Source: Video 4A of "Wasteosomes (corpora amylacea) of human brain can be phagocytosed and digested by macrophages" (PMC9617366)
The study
Wasteosomes (corpora amylacea) are granular polyglucosan bodies that build up in the ageing human brain and are released into the cerebrospinal fluid. The authors purify them from post-mortem human fluid, add them to cultured macrophages derived from the human THP-1 cell line (differentiated with PMA), and study how the two interact.

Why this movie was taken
It belongs to the third of three time-lapse sets, which differ in how the wasteosomes are labelled. Earlier sets used a sugar-binding lectin or a protein dye; here periodic acid-Schiff (PAS) labels the wasteosome's own carbohydrate. Green is CFDA-SE, a live-cell tracer loaded into the macrophages; red is PAS on the wasteosome. Single-panel confocal movie, 40x oil objective, 37 °C; bright-field was also recorded. Imaging took about one cycle every 2 min; the printed clock runs from 0 to 1216 min. Scale not given.

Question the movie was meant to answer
What do the macrophages and the PAS-stained wasteosome do over time, and does the red carbohydrate signal change in place, shape or distribution?

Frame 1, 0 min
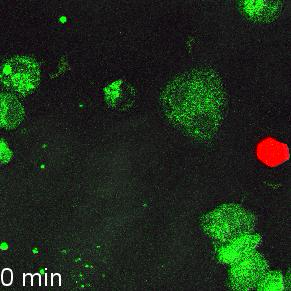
The system pairs human macrophages with a foreign-sized meal: a wasteosome, a compact body of polymerised glucose made in the ageing brain. PMA turns THP-1 monocytes into adherent macrophages, which normally probe particles with actin-driven protrusions, bind them through surface receptors, enclose them in a phagosome and digest them after fusion with lysosomes. CFDA-SE becomes fluorescent when esterases inside the cells cleave it and then couples to their proteins, so it marks cell bodies. PAS attaches dye to the polyglucosan itself, so its signal can report whether the carbohydrate is moved, broken up or taken into cells.

At 0 min the wasteosome lies free, with a clear gap between it and the nearest labelled macrophages: one broad cell beside it and a clustered group beyond. It is intact and compact, roughly half the broad cell's width, so engulfing it would demand much membrane. Its PAS signal is uniform but probably saturated, which would hide internal differences. No PAS is visible in any macrophage. The cells are mostly rounded and unevenly loaded; one smaller cell holds its tracer to one side, perhaps around a vacuole or because it is unhealthy. Scattered tracer-positive specks are probably cell fragments or vesicles.

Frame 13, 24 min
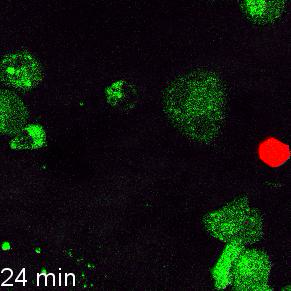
The macrophages are motile and changing shape, but none has touched the wasteosome. The clearest change is in the cluster nearest it: the uppermost cell goes from rounded to angular and, from about 16 min, pushes out a pointed corner roughly toward the particle. Macrophages typically extend such protrusions by actin polymerisation, so this one is probably exploratory; one corner cannot show that the cell senses the wasteosome. Beneath it, the strongly labelled cell elongates and slides sideways from between its neighbours, so contacts within the cluster are loose enough to rearrange.

Across the field, another macrophage crawls in beneath its neighbours, advancing mostly in the first 16 min and then slowing. A tracer-poor space opens behind its bright front, possibly a vacuole. The small lopsided cell stays put, consistent with poor health but not proof of it.

The wasteosome keeps its outline and PAS signal, with none visible in cells, so there is no sign yet of uptake or carbohydrate transfer.

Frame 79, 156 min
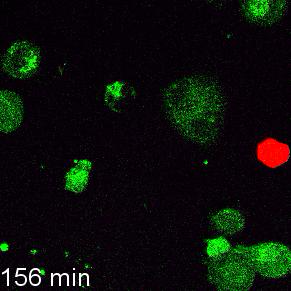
The macrophages are patrolling without engaging the wasteosome. The crawling cell leaves its neighbours, broad front leading and narrow tail trailing, and reaches the small lopsided cell by 88 min. They still touch at 112 min, when the lopsided cell's tracer is drawn out toward its visitor, suggesting adhesion. By 136 min they have separated, the lopsided cell has regained its shape, and the crawler has turned away. This looks like a brief encounter, with no engulfment. The crawler's tracer-poor space largely closed by 68 min, so a stable vacuole now seems less likely.

In the cluster, the uppermost cell withdraws its corner near the wasteosome, extends away from it at 88 to 112 min, then becomes small and round. It has probably loosened its adhesion, though movement out of the confocal plane could also shrink its profile. This supports exploratory probing over directed approach.

The wasteosome stays free, its outline and PAS signal essentially unchanged, with no clear PAS transfer into cells.

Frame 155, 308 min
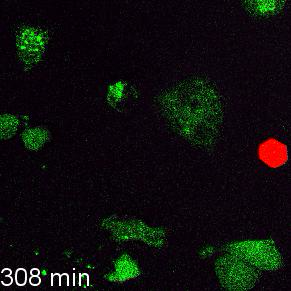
The macrophages keep roaming, and the nearest mobile ones move away from the wasteosome. The uppermost cluster cell, small and round at 156 min, has spread by 184 min, so its rounding was temporary, and it crawls off to become a long band by 308 min. The strongly labelled cell also leaves, trailing a thin strand to its old neighbours at 184 min, probably a retraction fibre or membrane tether. These two touch around 208 min, separate, then touch again at 280 min before parting, so their adhesions remain reversible. The earlier crawler heads toward the edge of the field and is lost from view.

At the far side, an edge macrophage stretches inward as one bent body, narrows to a waist at 276 min and parts into two by 284 min. A thin bridge lingers to 308 min. Late division is possible, but no mitotic rounding shows and PMA strongly blocks THP-1 cycling (PMC7347797); two overlapping cells pulling apart would look the same.

The broad cell nearest the wasteosome stays put without contacting it. From about 280 min the untouched particle's profile loses roughly a tenth of its area, probably through rotation or focus, since no cell has reached it; no PAS-positive fragments or uptake are evident.

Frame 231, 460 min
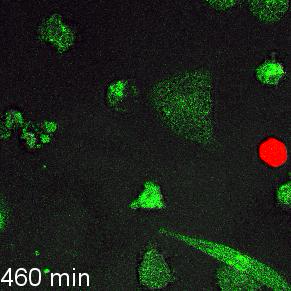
Two macrophages break apart while their neighbours keep roaming. The small, round pair at the far edge, still linked by its thin bridge, is largely intact at 388 min. The inner body blebs by 392 min, its partner by 396 to 400 min, and by 408 min both are clusters of small, tracer-positive bodies, which persist. This abrupt blebbing and fragmentation probably reflects apoptosis, though no death marker confirms it; shared cytoplasm or a common history could explain the near-simultaneous collapse. Neither visibly met the wasteosome, so contact with it is an unlikely cause.

The upper cell of the remaining cluster elongates into a spindle, extending at both ends to about 432 min before its knobbed tip partly retracts. The knob advances at first, so it is probably a protrusion rather than just a trailing tail. The broad cell straightens its side facing the wasteosome, briefly bowing it inward, as if contractile actin pulled between anchored corners; this edge retreats slightly.

A strongly labelled cell, perhaps the earlier one returning, enters by 400 min, touches a dim neighbour around 416 min and crawls inward. Newcomers approach the wasteosome from two sides without touching it. Its PAS signal and position remain essentially unchanged, so nearby cell movement and death have not dispersed its carbohydrate.

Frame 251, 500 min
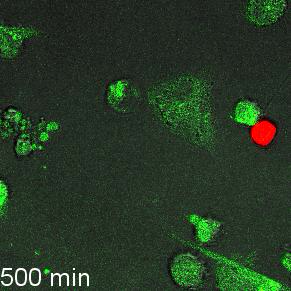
A macrophage has made the first contact with the wasteosome and appears to be pulling it. The small, strongly labelled cell above the particle moves toward it, trailing a thin, tracer-poor line back to the edge of the field from about 476 min, probably a retraction fibre left as it crawled in. It nearly reaches the particle by 496 min and touches it at 500 min. In those last 4 min the wasteosome, stationary until now, shifts toward the cell and changes orientation, while the cell also draws back. The lopsided cell and dead-cell fragments hold position, so this is not drift. Surface receptors, or opsonins on the particle, probably provide the grip, with actomyosin contraction supplying the force; a short, unlabelled protrusion could have caught it before the cell bodies met.

The macrophage remains compact, with no visible cup around the particle, so this is capture rather than engulfment. The PAS-labelled profile shrinks by about a quarter within those 4 min, far too abruptly for digestion, so it was probably rotated, tilted or lifted from the focal plane. No PAS is seen in the cell.

The other newcomer moves away, so nearness alone does not trigger engagement. The lower strongly labelled cell crawls toward the spindle cell instead.

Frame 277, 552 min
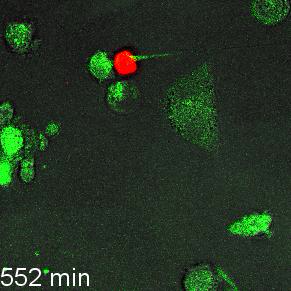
The macrophage now hauls the wasteosome across the culture, so the first contact was a firm, load-bearing attachment. It retreats past the broad cell and along its upper margin, drawing the particle behind it for roughly six particle widths before reaching the lopsided cell. A narrow, tracer-positive neck links the two, clear at 520 and 532 min.

The thin line that trailed from the cell on its approach runs from between cell and particle at 504 min and from the wasteosome's far side by about 516 min. At 532 min tracer fills much of it, well beyond the broad cell. The length filled then varies from frame to frame while a fainter line continues toward the edge of the field. This is probably the macrophage's own retraction fibre, still anchored beyond view and now running along or around the particle, with cytoplasm moving in and out or the strand crossing the focal plane. Full enclosure is not evident.

The PAS signal stays with the compact particle; its overlap with tracer need not mean carbohydrate transfer, and its changing outline could reflect rotation or focus.

The broad cell withdraws its side facing the lopsided cell without competing for the particle. Strongly labelled macrophage bodies move among the dead-cell fragments and displace some, possibly beginning efferocytosis, though no uptake is resolved.

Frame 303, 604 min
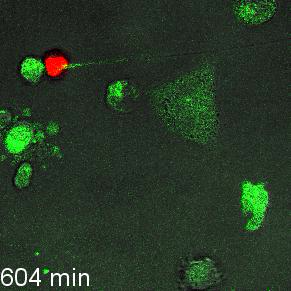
The macrophage keeps towing the wasteosome without engulfing it. It leaves the lopsided cell behind and drags the particle nearly three more particle widths, mostly in the first 16 min, then slows. The tracer-positive neck stretches and shortens, clearest at 568 and 584 min, and the pair sit close again at 604 min, so the link is probably an elastic membrane process under actomyosin tension. At 596 min a tracer-rich band crosses the cell in line with neck and trailing thread, supporting a continuous tether along or around the particle.

The thread stays straight behind the particle, its tracer-positive stretch varying in length and a faint line continuing toward the edge of the field. Its anchor therefore still lies out of view.

The PAS outline changes reversibly, fitting rotation or focus, and no PAS appears in the cell body.

The broad cell re-extends a corner toward the lopsided cell, while the strongly labelled cell below swings its long axis by about 90°. Among the fragments, two bright bodies meet by 576 min, share one elongated outline from about 588 min and look like a single round body at 604 min; tight apposition, fusion or one cell overlying another would look alike.

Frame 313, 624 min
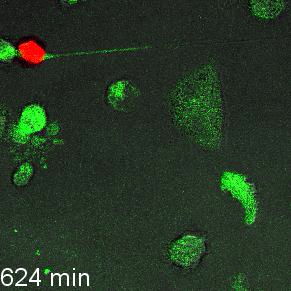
The macrophage still tows the wasteosome, now as a tug against an elastic tether. Cell and particle advance until 608 min, are drawn partly back by 616 min, then move on again, gaining roughly one particle width overall. The stationary lopsided cell rules out drift. The reversal probably means that cell traction briefly lost to tension in the straight, anchored thread, though the cell may also have backed up.

A tracer-rich process bridges to the particle at 608 min, and at 616 to 620 min tracer passes along its underside into the thread. This strengthens the case for one continuous strand of cytoplasm. The tracer-positive part of the thread ends longer, through cytoplasm entering it or better focus. The PAS outline again varies without visible shedding or transfer.

The broad cell withdraws its corner facing the lopsided cell. Among the fragments, the single bright body stretches into two lobes and shifts toward the towed pair, weakening the case for completed fusion or engulfment.

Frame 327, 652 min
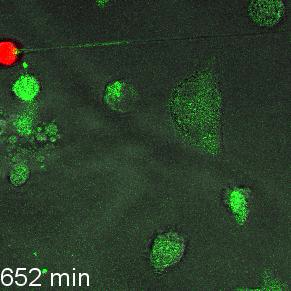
The macrophage probably still tows the wasteosome, although the cell itself leaves view after 632 min. The particle advances almost another particle width until the edge of the field cuts it off, so its PAS profile at 652 min cannot be read as a loss of carbohydrate. At 628 to 636 min, still whole, it shows nearly nine-tenths of its area just before capture, so its earlier shrinkage was largely reversible. A tracer-positive spot persists where the thread joins it, while the adjoining strand thins, as expected if a limited amount of cytoplasm is being stretched. The whole visible thread shifts sideways while staying straight. It is therefore probably suspended under tension and anchored beyond view, rather than stuck to the substrate along its length.

The bright body among the fragments rounds up and moves toward the particle without touching it, leaving a dimmer lobe behind. A faint tracer-positive neck still joins the two at 644 to 652 min, so this is probably one cell, or two in contact, stretching out rather than separating. A speck near it at 652 min is probably drifting debris.

The strongly labelled cell below the broad cell retracts one end and contracts, showing a ruffled, tracer-poor margin from 648 min. Its rounded neighbour crawls away behind changing protrusions.

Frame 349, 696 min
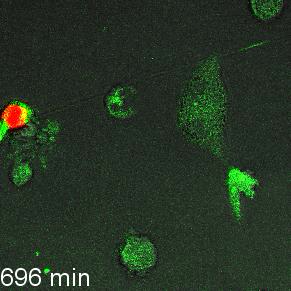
A second macrophage now takes hold of the wasteosome and begins to wrap it. The bright body touches the particle by 660 min, spreads beneath it by 672 min, then draws it back among the fragments, about two to three particle widths. This reverses the earlier haul, so the first macrophage, out of view, has probably lost its grip. The dimmer lobe, joined by a tracer-positive neck at 660 to 672 min, is drawn up beneath the particle by 680 min, as if the stretched body were shortening.

At 688 to 696 min tracer rims the particle's upper and far sides, consistent with a phagocytic cup, though full closure is unproven. PAS stays with the particle; its smaller profile may reflect focus or covering membrane.

The thread bends at 676 to 680 min, and its tracer-filled stretch retreats several particle widths toward the anchored end, leaving a faint line. This suggests cytoplasm detached from the particle, or a sliding strand. By 696 min the thread lies against the lopsided cell, which starts to move after hours in place, so the thread may be pushing it.

The strongly labelled cell near the broad cell crawls toward it and branches.

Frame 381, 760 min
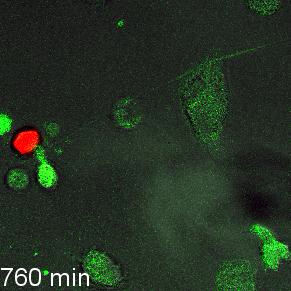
The attempted engulfment fails: the wasteosome comes out of its macrophage wrapping intact. Tracer still caps it at 704 min, but by 720 min the cap has slid to one side, and by about 744 min the bright body beside it has drawn apart. The wrapping was therefore partial, an open cup or surface spreading. The PAS signal again fills a broad, angular profile, so its shrinkage at 688 min was probably covering or tilt, not digestion.

A second tracer-rich body appears among the fragments at 708 min, where an unlabelled-looking outline sat at 692 to 704 min, so it probably came into focus rather than arriving. It then rounds up and pulls away, tethered to the particle by a neck. It may be the lobe drawn up beneath the particle, or the second of the two bright bodies that met earlier. Its dimmer centre at 736 min and the thinning of the fragments suggest efferocytosis, though displacement is equally possible.

Tracer refills the thread, which bends at the broad cell's upper tip, perhaps snagged there. The lopsided cell, beside the thread, is displaced almost its own width by about 720 min, then rests, consistent with the thread shoving it. The strongly labelled cell retracts its branches and crawls away from the broad cell, repeatedly changing shape.

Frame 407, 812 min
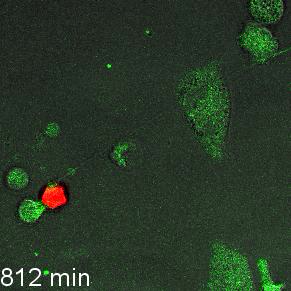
A macrophage still tows the wasteosome without engulfing it. The tethered body draws the particle about two widths away from the bright body at the edge, mostly by 784 min, and then swings around it. The bright body leaves view the other way with no visible strand between them, favouring two cells over two lobes of one. The neck shortens and the hauling body dims, perhaps through rounding, focus or dye loss. PAS is briefly overlain by tracer at 768 min, then again fills an angular, intact profile.

The lopsided cell, displaced once already, shifts again by about its own width toward the particle's side. The thread, taut across it at 768 to 776 min, probably drags it, implying weak adhesion; the nearby round body stays put, excluding drift. A tracer-positive cap and bead persist where the thread meets the particle.

A newcomer crawls in, touches the broad cell's tip at 792 min and moves on. By 804 min the adjacent thread has faded, perhaps disturbed by its passage, though a faint line still reaches the particle at 812 min.

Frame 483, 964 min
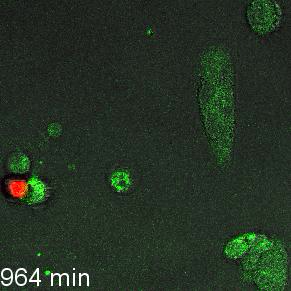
The tether loses its far anchor and collapses into its macrophage, which spreads along the wasteosome but again fails to keep it inside. Tracer fills the neck and nearby thread by 864 min. At 876 min the thread still runs past the broad cell to the edge of the field; at 880 min it ends at a corner drawn out from that cell, where a tracer-poor blob sits at 884 min. The blob travels along the thread toward the macrophage, tracer-rich by 896 min, and by 912 min only a short, thick process remains. This fits detachment, brief snagging and recoil of a strand under tension. The lopsided cell moves with the sweeping thread until 888 min, then stops and stays as a ring with a tracer-poor centre, so the thread was probably dragging it.

Tracer masks the PAS from 924 min and it is nearly lost at 936 to 948 min, while the particle's dark border passes from one flank of the cell to the other. PAS returns compact on that far flank by 952 min. The particle therefore probably rolled over or under the cell, or briefly lay in a pocket; digestion is unlikely.

The broad cell narrows into a spindle. Far from the particle, the strongly labelled macrophage and a second small body round up side by side at 948 to 956 min against a dimmer neighbour.

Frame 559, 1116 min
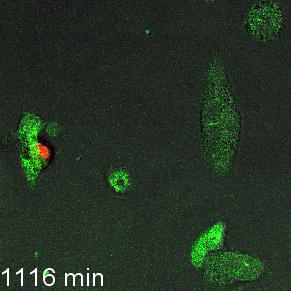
The macrophage tightens its hold on the wasteosome and covers more of it, but does not demonstrably complete engulfment. At 988 to 1016 min two tracer-positive lobes flank the particle. A single body lay beside it at 976 to 984 min and tracer joins the lobes along its side, so they are probably one cell draped around it. They gather into one mass beneath it by 1040 min, and the cell then elongates. Tracer overlies the particle by 1064 min and almost masks its PAS at 1076 to 1092 min, while the dark bright-field border remains. PAS reappears at 1100 min, is covered at 1104 min and is half exposed again at 1112 to 1116 min. Such quick reversals fit transient wrapping by actin-driven membrane, or rolling and focus, rather than digestion; no separate PAS-positive fragments appear.

The dim round body among the fragments, next to the particle at 972 min, is gone at 976 min; it may have been displaced, burst or taken up.

The small macrophage pulls away from the strongly labelled cell from 976 min, joined to it by a thin strand until about 1000 min, then crawls past the broad cell and leaves view by 1116 min. The strongly labelled cell and its dim neighbour separate, then touch again. The ring-like cell stays put, excluding drift.

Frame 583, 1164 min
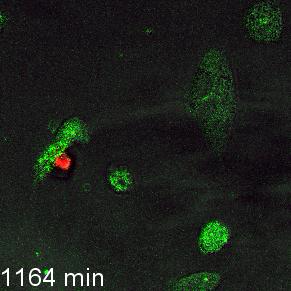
The macrophage briefly covers the wasteosome again, then exposes it intact while carrying it inward. Tracer masks nearly all the PAS at 1124 to 1132 min, while the particle's dark border shows on both sides of the cell. A small PAS patch reappears at 1140 min, and by 1156 min the signal is bright and compact in a notch on the opposite flank of the stretched cell from its dark border at 1140 min. Such rapid recovery argues against digestion: the membrane probably slid over or under a rolling particle, perhaps with a focus change, without sealing a lasting phagosome. No PAS-positive fragments separate.

The cell tilts, its broad front pushing inward past a dim round body that stays put, so this is crawling, with the particle gripped along its flank.

The strongly labelled macrophage widens its front, breaks contact with its dim neighbour by 1140 min and rounds up, while the neighbour crawls toward the field's edge. The spindle-shaped broad cell re-spreads.

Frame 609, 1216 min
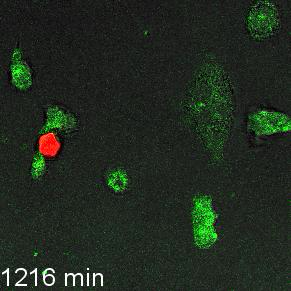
The macrophage now straddles the wasteosome, still gripping it without keeping it inside. Between 1172 and 1192 min, the cell narrows beside the particle into a spreading front and a tapering tail. By 1200 min the particle sits between them, with tracer running along its side to connect the two. Cell and particle swing about one and a half particle widths toward the field's edge, mostly from 1184 to 1200 min, then partly return; the stationary ring-like cell excludes drift. Actin probably extends the front while myosin contracts the tail, which shortens by 1216 min.

Tracer overlaps the narrowed PAS profile at 1208 min, but by 1216 min the profile is broad, angular and bright again. It still covers only about half its area at the start and about 60% of that just before capture. The carbohydrate thus ends displaced and smaller in profile, without visible fragments or clear transfer; tilt or focus may explain the difference, but gradual surface erosion cannot be excluded with a saturated signal and a single plane.

A newcomer crawls toward the pair without touching it. The strongly labelled macrophage elongates, its brief waist at 1208 min widening again, so no division is seen.

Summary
THP-1 macrophages crawl, probe and grip surfaces with actin-driven protrusions; receptors or opsonins probably bind the wasteosome, whose carbohydrate epitopes are recognised by natural IgM (PMC8273382). For about 8 h they roamed without touching it, including the broad cell beside it. Two distant, bridged bodies broke up at 392 to 408 min, probably by apoptosis. At 496 to 500 min a compact, strongly labelled macrophage, already trailing a thin fibre, captured the particle. It towed it across the field until about 650 min, with a tracer-positive neck ahead and the fibre now running behind the particle. A second macrophage made contact by 660 min, pulled the particle back and partly wrapped it (688 to 704 min), then lost that covering by 720 to 744 min. Another tracer-positive body kept hold. The tether lost its far end at 876 to 880 min and was reeled in by 912 min. PAS was masked at 924 to 948 min, then returned on the macrophage's opposite flank by 952 min. This macrophage, probably the same one, repeatedly covered and exposed the wasteosome and straddled it at 1216 min. No lasting engulfment was shown.

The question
The movie answers partly. Macrophages clearly capture, tow and transiently wrap the wasteosome (500, 624, 696, 1076 to 1148 min). The PAS signal moves with the particle, and its losses are reversible: the signal returns compact by 952 and 1152 min. No persistent separate PAS-positive fragments, or clear transfer into cells, appear; the faint excess close to the particle falls off with distance like optical spread. Its profile does change. It lost about 15% before any contact and another quarter within 4 min of capture, too fast for digestion, yet regained nearly 90% of its pre-capture area at 628 to 636 min. The final profile is about half the starting area and 60% of the pre-capture one, so most of the lasting decrease follows 636 min. In the companion PAS movie an untouched wasteosome kept a roughly constant profile for over 10 h, so imaging alone need not shrink it. Tilt, focus and covering explain the abrupt swings; gradual surface erosion remains possible, and saturation and single-plane imaging prevent a firm answer.

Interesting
1. The first macrophage's fibre existed before capture, stays straight and fills with tracer. The lopsided cell lies still until the thread reaches it (688 to 696 min), is carried about three of its own widths, and stops at 888 min as the thread recoils. I am fairly confident that the thread carries force, less so that its cytoplasm is continuous. Laser cutting, with membrane, actin and microtubule labels, would test recoil and composition.

2. Wrapping repeatedly fails to last (704 to 744 and 1076 to 1152 min). The particle may be too large or angular for these small cells, or weakly bound over parts of its surface. Confidence in reversibility is moderate. Three-dimensional actin imaging, a phagosome-closure assay and size-sorted particles would separate these.

3. The broad macrophage ignores a nearby particle for 8 h, while compact, strongly labelled cells seize it, and a second takes over near 660 min. Cells may differ in receptors or activation, but chance contact is plausible with so few cells; confidence is low. Many particles tracked with receptor staining, and receptor blocking, would test it.

